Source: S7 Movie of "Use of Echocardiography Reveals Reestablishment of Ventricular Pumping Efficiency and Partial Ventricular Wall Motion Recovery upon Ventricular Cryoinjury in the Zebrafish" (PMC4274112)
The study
The authors use 2D echocardiography (ultrasound) in living, anaesthetised adult zebrafish to measure how the ventricle pumps and how its wall segments move. They compare fish before and after a local freezing injury (cryoinjury) of the ventricle, or a sham operation, imaging the same fish repeatedly.

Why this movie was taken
It is one time point of a series on one fish, 7 days after cryoinjury of the ventricular apex (label "CI, 7 dpi"); the same fish was also filmed before injury. Single greyscale panel, sagittal section, head to the right, ventral side up. Grey level is ultrasound echo strength; there is no fluorescent marker. V, ventricle; the asterisk, present in only some frames, marks the injured apex. The ruler at right is in mm (2 to 10). The caption says acquired at 48 Hz, but the frame prints "Frequency 48 MHz" and the methods give 40 frames per second, so exact timing is unsure. No clock is printed. The strain of this fish is not stated.

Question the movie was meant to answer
How do the ventricle and its wall move during the heartbeat 7 days after cryoinjury?

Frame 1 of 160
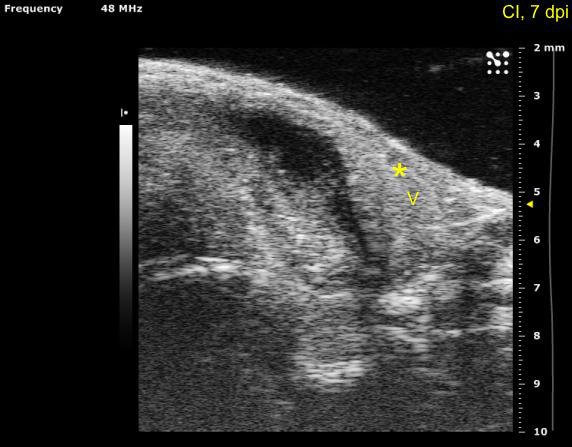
The system is a living, two-chambered zebrafish heart, one week into repair of a frozen apex. The atrium normally fills the ventricle through a valve, and the ventricle then ejects into the elastic bulbus arteriosus, which smooths flow toward the gills. Its wall is a thin compact layer of cardiomyocytes around a spongy meshwork of trabeculae. Blood fills that meshwork, and fish red cells are nucleated and scatter sound well. This probably explains why the ventricle appears here as a grainy, moderately echogenic mass beneath the ventral body wall, without a sharply outlined lumen.

The injured apex lies just ventral to the chamber's centre. In other cryoinjury studies, by about 7 days dead muscle is being cleared and replaced by fibrin- and collagen-rich tissue, while surviving border cardiomyocytes proliferate. Such tissue cannot shorten actively, so the remaining muscle may have to drag or stretch it. The movie probes that mechanical mismatch.

For now the apex shows no clear difference in echo from neighbouring wall, so the lesion's extent cannot be read here. An echo-poor band borders the ventricle on its tail side, possibly fluid in or near the pericardial space. One frame cannot fix the phase of the beat; wall motion must reveal it.

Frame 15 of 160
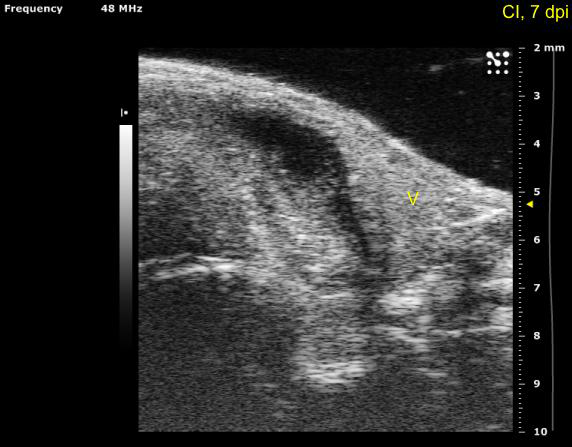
The ventricle cannot be judged over most of this interval, because the first 11 frames repeat one still image to show where the injured apex lies. Live motion starts at frame 12, when the asterisk goes, so only about four frames of heart activity are available, or 0.08 to 0.1 s if playback follows the stated 40 to 48 frames per second.

In those few frames the grain in the middle of the ventricle stays almost the same from one frame to the next, while the grain nearer the apex, around the label, changes more. Moving blood would scramble its scatter between frames, whereas muscle and standing blood keep theirs. So blood in the mid-chamber is probably almost at rest, with some flow still going on toward the apex. The tail-side edge and the ventral body wall over the apex hold position. This is too short a stretch to say whether the injured wall is stiff.

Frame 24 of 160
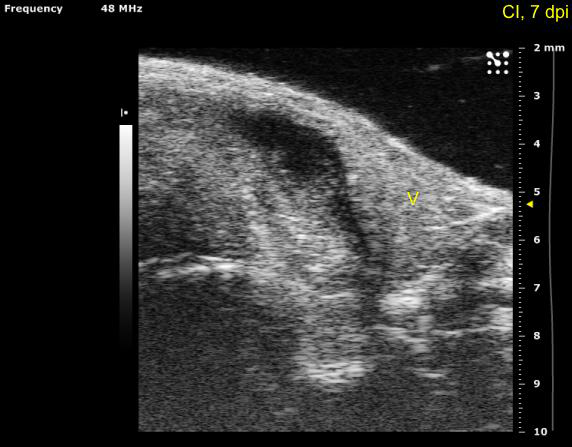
The ventricle is in a pause of its cycle, with blood in the mid-chamber nearly at rest. The grain there is carried over almost unchanged from frame to frame, and the inner reflectors between apex and base move very little. Near the label the grain still changes somewhat, so a little blood may be moving toward the apex.

At the chamber's dorsal border, beside the bright tissue under the base, a fine bright line stands off with a dark slit behind it, clearest around frames 16 to 20. It could be the wall of the atrium, which lies dorsal to the ventricle in zebrafish, drawn in and leaving fluid behind it; this is a guess from position. The interval is only about 0.2 s at the stated rates, and a pause could be the relaxed phase or the brief hold between filling and ejection. The tissue on the head side shifts slightly ventrally. With no part of the wall moving much, the apex's stillness says nothing about the lesion.

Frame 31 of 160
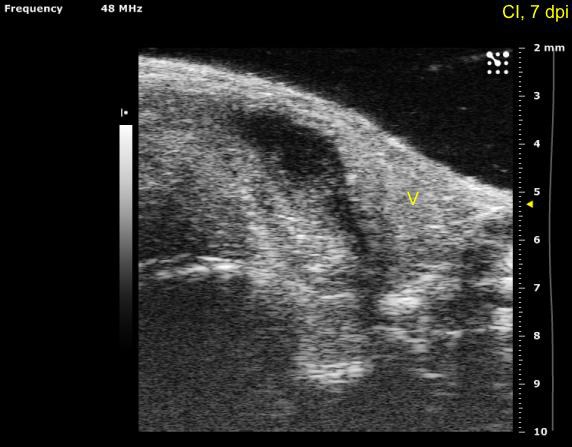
The heart leaves its pause abruptly, as blood starts to move throughout the ventricle within about three frames. Between frames 25 and 28 the grain in the mid-chamber, around the label and along the path toward the head side of the base changes from steady to scrambled in every frame, as moving blood would make it. At the same time the inner reflectors between chamber and base begin to move toward the apex.

The onset reaches the head-side part of the base, where the outflow to the bulbus should lie, and the base is drawn toward the apex, so the start of ventricular ejection fits best. Rapid filling could also start suddenly and is not excluded yet.

On the head side the bright line bordering the ventricle breaks up to a stub, and the echo-poor area dorsal to it becomes more upright. That tissue is also sliding ventrally, so a jaw or gill movement or a change of plane could explain it. The tail-side edge barely moves, so the beat shows in flow and base motion rather than in a shrinking outline.

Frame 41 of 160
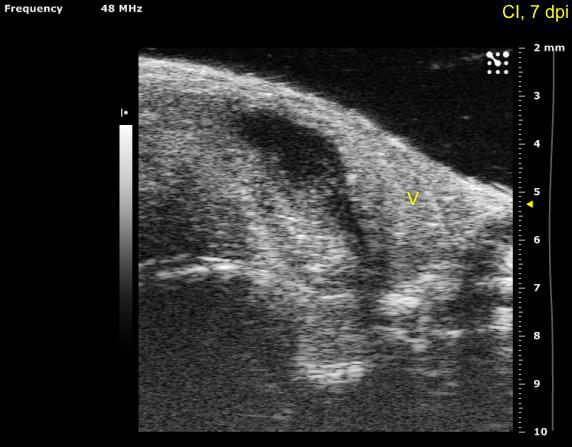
The ventricle is probably ejecting. Its grain stays scrambled from frame to frame, from near the apex through the mid-chamber to the head side of the base, so blood keeps moving. The inner reflectors between chamber and base slide toward the apex by roughly 0.03 to 0.04 mm. The base descending toward the apex shortens the chamber along its long axis, while the outline changes little, which is why the beat is hard to see by eye.

The wall over the injured apex is not drawn inward toward the base; if anything it follows slightly ventrally. That would suit muscle that is not shortening, but the neighbouring tissue is moving too.

On the head side the echo-poor area enlarges and the body surface lifts as a thin bright layer, while tissue there slides toward the head. A jaw or gill movement explains this more simply than the beat. About 0.6 to 0.75 s of live recording has now passed at the stated rates.

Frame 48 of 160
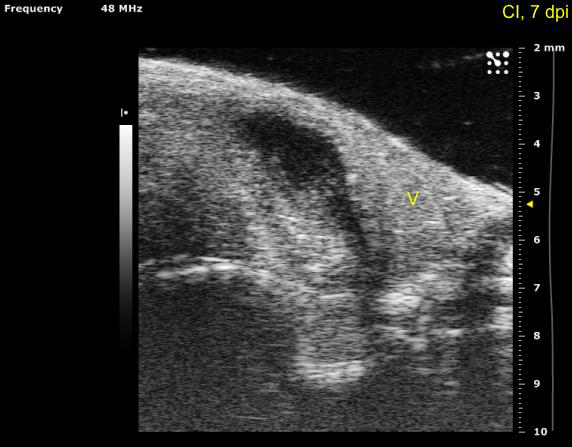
Blood keeps moving through the ventricle and the base keeps descending, so the probable ejection continues. The grain in the mid-chamber and beside the base is renewed in every frame, and the inner reflectors move a further 0.04 mm or so toward the apex. The short bright streak in the head-side half of the chamber rides with them, so it is probably an inner wall or trabecular surface near the base.

The tail-side edge and the echo-poor band hold position, so little shortening crosses the short axis in this plane. The injured apex moves very slightly outward with the ventral body wall rather than toward the base.

The slanted echo-poor area on the head side stays dark and nearly unchanged. Since the ventricle moves while this area does not, it is unlikely to be reporting the beat directly, and a held jaw or gill posture fits it better. From about frame 45 the tissue under the base starts to edge ventrally, the first sign of a wider movement of the fish.

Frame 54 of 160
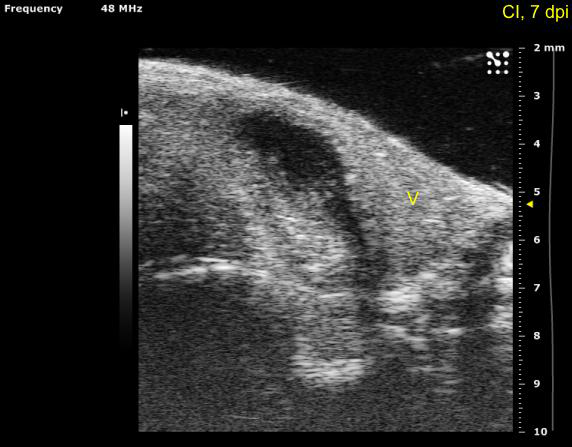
Two movements overlap here: blood keeps moving inside the ventricle, and the whole fish starts to shift. The grain in the chamber is still scrambled frame by frame, so the probable ejection continues. At the same time the body surface on the tail side of the heart slides about 0.04 mm toward the tail, and the bright tissue beneath the ventricular base moves ventrally. Tissue far from the heart, including the belly, begins to move too, so this is a movement of the body, not of the heart.

A breathing or swimming twitch in the lightly anaesthetised fish is a plausible cause, but none is seen directly. It means that wall positions in these frames mix cardiac and body motion. The continued ventral travel of the inner reflectors near the base therefore cannot all be counted as ventricular shortening, and the outward shift of the injured apex cannot be assigned to the lesion. The echo-poor area on the head side persists.

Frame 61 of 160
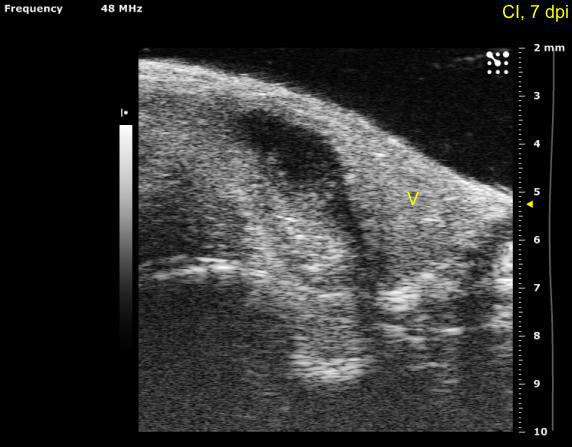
The body shift reaches its peak while blood still moves in the ventricle. At about frame 60 the body surface on the tail side of the heart has slid roughly 0.1 mm toward the tail, and the bright tissue beneath the base has moved ventrally with it. The thin raised layer toward the head looks flatter by the end. Because skin, belly and deep tissue take part, this is the fish moving and not the heart.

Inside the chamber the grain remains scrambled in every frame. The inner reflectors near the base have moved about as far toward the apex as they will in this interval and are slowing, so ventricular shortening is probably nearing its end, although some of that travel belongs to the body shift. The echo-poor band on the tail side keeps its width and moves as a unit with its surroundings. The injured apex cannot be compared fairly with surviving wall during this movement.

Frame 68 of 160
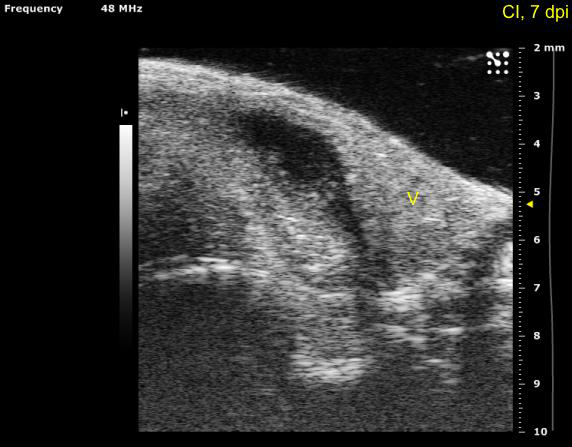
The fish settles back after its shift, and the ventricle is near the end of its probable ejection. The body surface slides back toward the head by roughly half of its earlier displacement. The inner reflectors between chamber and base no longer travel toward the apex; they stay at their most ventral position. The grain in the mid-chamber and beside the base is still renewed frame by frame, so blood has not yet come to rest.

A base held down toward the apex while flow continues would fit late ejection, with the muscle near its shortest length. The echo-poor area on the head side is smaller now than before the body moved, which suggests that its size depends on how the fish lies in the imaging plane. The wall over the injured apex rides with the body surface, so its own motion is still not separable.

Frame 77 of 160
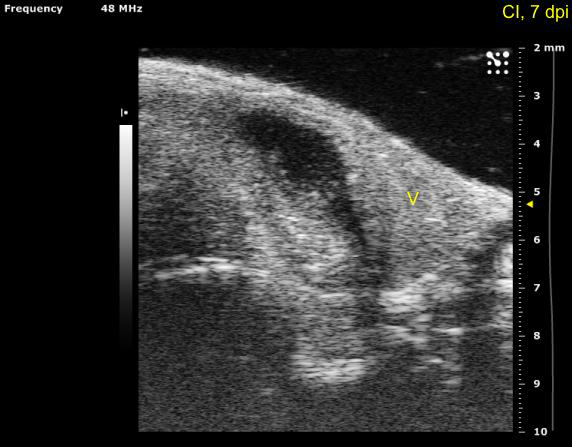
Blood flow in the ventricle dies away, so the probable ejection is ending. From about frame 71 the grain near the label, and then that in the mid-chamber and toward the head side of the base, begins to persist from one frame to the next. The base stays close to the apex, as it would in a ventricle that has finished shortening and has not yet refilled.

The region just dorsal to the moving reflectors keeps scrambling its grain. Its position suits the atrium, which receives venous blood while the ventricle rests, but it carries no label here, so this is probable only.

On the head side the ventral part of the echo-poor area looks broader and darker again from about frame 72, as the fish finishes settling back. Return of the tissue to its earlier plane explains this more simply than blood collecting near the base. Injured apex and surviving wall are now both nearly still.

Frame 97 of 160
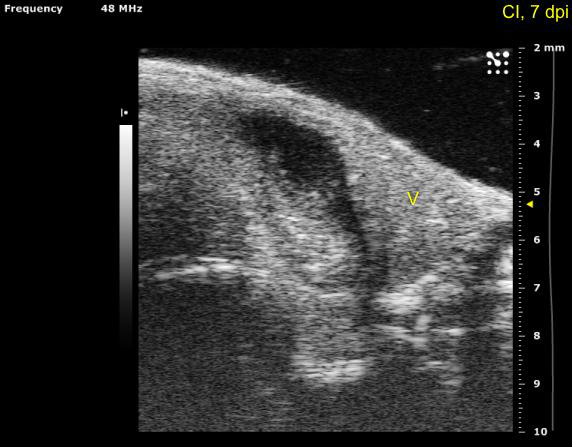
The ventricle rests for most of these 20 frames, in what is probably the slow part of relaxation. From about frame 80 to 95 the grain in its middle is almost unchanged from frame to frame, so blood there is nearly still. The inner reflectors near the base drift back away from the apex by about 0.03 mm, a slow lengthening that would suit a small passive filling. Dorsal to them, the probable atrium keeps a scrambled grain, so blood is still moving in it.

In the last two or three frames blood begins to stir around the label again. This may be the start of atrial contraction. In other adult zebrafish, the ventricle fills mainly during atrial contraction and little before it (PMC5278526).

Under the base, the short upright echo regains contrast by about frame 84 and then persists. It was also present in the first 30 or so frames, so it is reversible; an atrial, valve or gill surface turning toward the beam could do this. The injured apex and surviving wall are equally quiet, as expected in a resting ventricle.

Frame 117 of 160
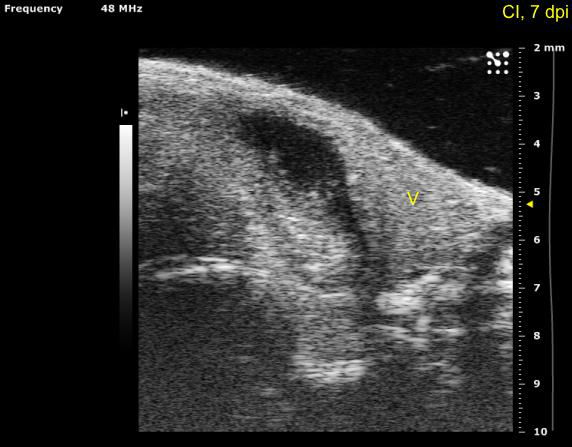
The ventricle fills. Blood moves between the probable atrium, dorsal to the base, and the region around the label, most strongly from about frame 99 to 112, and comes to rest by about 117. During this flow the inner reflectors near the base move away from the apex by about 0.14 mm, so the ventricle lengthens. Its tail-side and head-side edges also move slightly outward.

The probable atrium narrows meanwhile: its ventral border moves dorsally, and at its dorsal border a fine bright line lifts off, with a dark slit behind it. Atrial contraction pushing blood into the ventricle would produce all of these together. It is a reading from position and timing, because the chamber is unlabelled.

The wall over the injured apex does not move outward with the side walls. It moves about 0.04 mm inward, toward the base, taking the body wall with it. This is small, but it suggests that the apex is not moving in step with the surviving wall. The echo-poor patch on the head side changes from compact to diffuse near frame 107.

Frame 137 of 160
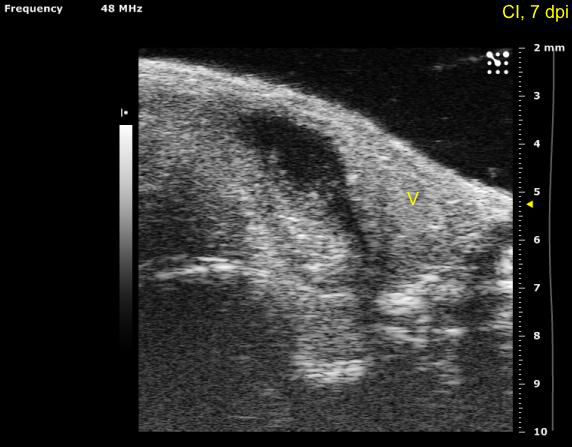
The filled ventricle pauses and then begins a new beat. Until about frame 124 its grain is nearly fixed, so blood is at rest and the base is at its farthest from the apex. Between frames 125 and 128 the grain suddenly scrambles from the label to the head side of the base, and the base then starts back toward the apex. The same onset occurred at frames 25 to 28, so one cycle lasts about 100 frames. A pause after filling followed by sudden flow fits the start of ejection.

At 40 to 48 frames per second, 100 frames would be 2.1 to 2.5 s, or 24 to 29 beats per minute. Anaesthetised adults in another study had about 63 to 125 beats per minute (PMC5278526), so playback is probably slowed, although true slowing of this heart is possible.

The slit at the dorsal border of the probable atrium closes, as it would when the atrium refills during ejection. The upright echo under the base fades at about the same moment, which links it loosely to the beat. The injured apex has barely begun to move.

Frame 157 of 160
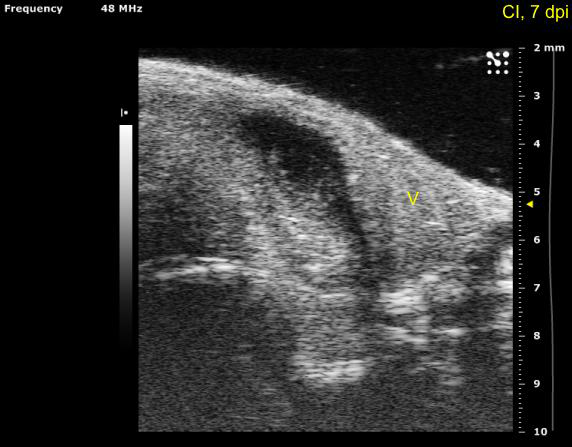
The ventricle is probably ejecting again. Its grain stays scrambled from the label to the head side of the base, and the inner reflectors near the base move about 0.08 mm toward the apex. The short bright streak seen at frame 157 is one of these reflectors: it has been in view earlier and travels with the base, so it marks an inner wall surface and its movement reports shortening along the long axis.

The fish itself is now still, so the wall can be compared. From the pause at frame 121, the side edges move inward by only about 0.01 to 0.02 mm, while the wall over the injured apex moves outward by about 0.04 mm, carrying the body wall slightly with it. An apex that cannot shorten would be pushed outward when the surviving muscle raises the pressure or when the base descends. Sliding of the whole ventricle toward the belly would look similar, so this is suggestive only.

The short upright echo under the base partly returns by frames 154 to 157. About 3.0 to 3.7 s of live recording has passed at the stated rates.

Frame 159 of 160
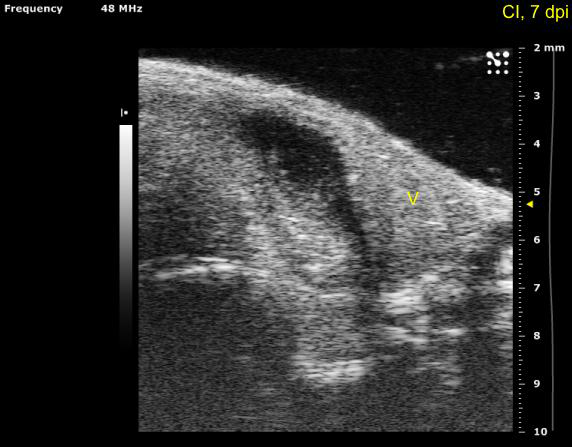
Ventricular flow continues as the movie stops, with the grain around the label and toward the head side of the base still changing between these last frames. At the stated rates the step is only about 0.05 s, so no wall movement is expected to be visible, and the tail-side edge, the band and the tissue beneath the base look the same. The final frame of the file repeats frame 159.

The short bright streak inside the ventricle remains, a little weaker. It is the inner surface that has been travelling with the base, so its near-fixed position over two frames does not mean that the nearby spongy wall has stopped shortening.

The movie therefore ends during a probable ejection that is not complete. It contains one ejection mixed with a body movement, one rest and one filling, and the beginning of the next ejection.

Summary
The zebrafish atrium fills a spongy, trabeculated ventricle, which ejects into the elastic bulbus arteriosus. At 7 days after cryoinjury others find about 16% of the ventricular wall still damaged, with a fibrin margin around a loose collagen network (PMC3078894), so surviving muscle should do the shortening.

This heart beats, but mostly along its long axis and with small movements. The first 11 frames are one still image. At frames 25 to 28 blood suddenly moves through the ventricle and the base descends toward the apex: probable ejection, lasting to about frame 75. From about 48 to 72 the whole fish also shifts by up to 0.1 mm and settles back. The ventricle rests until about 95. It then fills until about 115, as the base moves away from the apex by about 0.14 mm and the probable atrium narrows. After a short pause, ejection starts again at 125 to 128 and continues to the end. The cycle is about 100 frames. That is 2.1 to 2.5 s at the stated rates, slower than the 63 to 125 beats per minute of other anaesthetised adults (PMC5278526), so playback is probably slowed. The same fish before injury has a cycle of similar frame length, so the injury need not be the cause.

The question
The frames answer it in part. The base travels about 0.15 to 0.19 mm away from the apex around filling (frames 81 to 121) and about 0.1 mm back by frame 157, when ejection is incomplete. The side edges move by only about 0.02 mm, outward in filling and inward in ejection. The injured apex moves the other way: about 0.05 mm inward during filling and 0.04 mm outward during ejection. Measured relative to the apex, the ventricle lengthens by about 0.10 to 0.13 mm in filling, against roughly 0.2 to 0.27 mm in this fish before injury, where the apex was almost still. This fits an apex that does not shorten and may be pushed out by the surviving muscle. Another study also found injured segments akinetic by speckle tracking (PMC4390243). Confidence is high that there is a cycle, and moderate for which phase is ejection, because atrium and bulbus are unlabelled here. It is low to moderate for the apex, since only one clean beat is available, the planes differ, and the whole ventricle could slide.

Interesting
1. The injured apex moves opposite to the side walls. Passive bulging of scar tissue would do this; so would sliding of the whole heart along the body wall, which moves with the apex. Confidence is low to moderate. Speckle tracking over many beats in several planes, compared with sham fish and with histology of the same heart, would separate these.

2. A fine bright line and dark slit appear dorsal to the base near frames 16 to 20 and again near 108 to 130, before each ejection. This probably shows the atrium drawing in its wall as it fills the ventricle, the main route of filling in other adult zebrafish (PMC5278526). The short upright echo under the base also comes and goes, more loosely. Confidence is high that the line recurs, moderate on its identity. Doppler of inflow and outflow with ECG would test it.

3. An echo-poor band along the ventricle's tail side keeps its width throughout the beat. A narrower band is present in this fish before injury, so part of it is probably normal; extra pericardial fluid after surgery, or a different plane, could widen it. Confidence is high that it is present, low on its identity. Serial sham recordings and histology would test it.

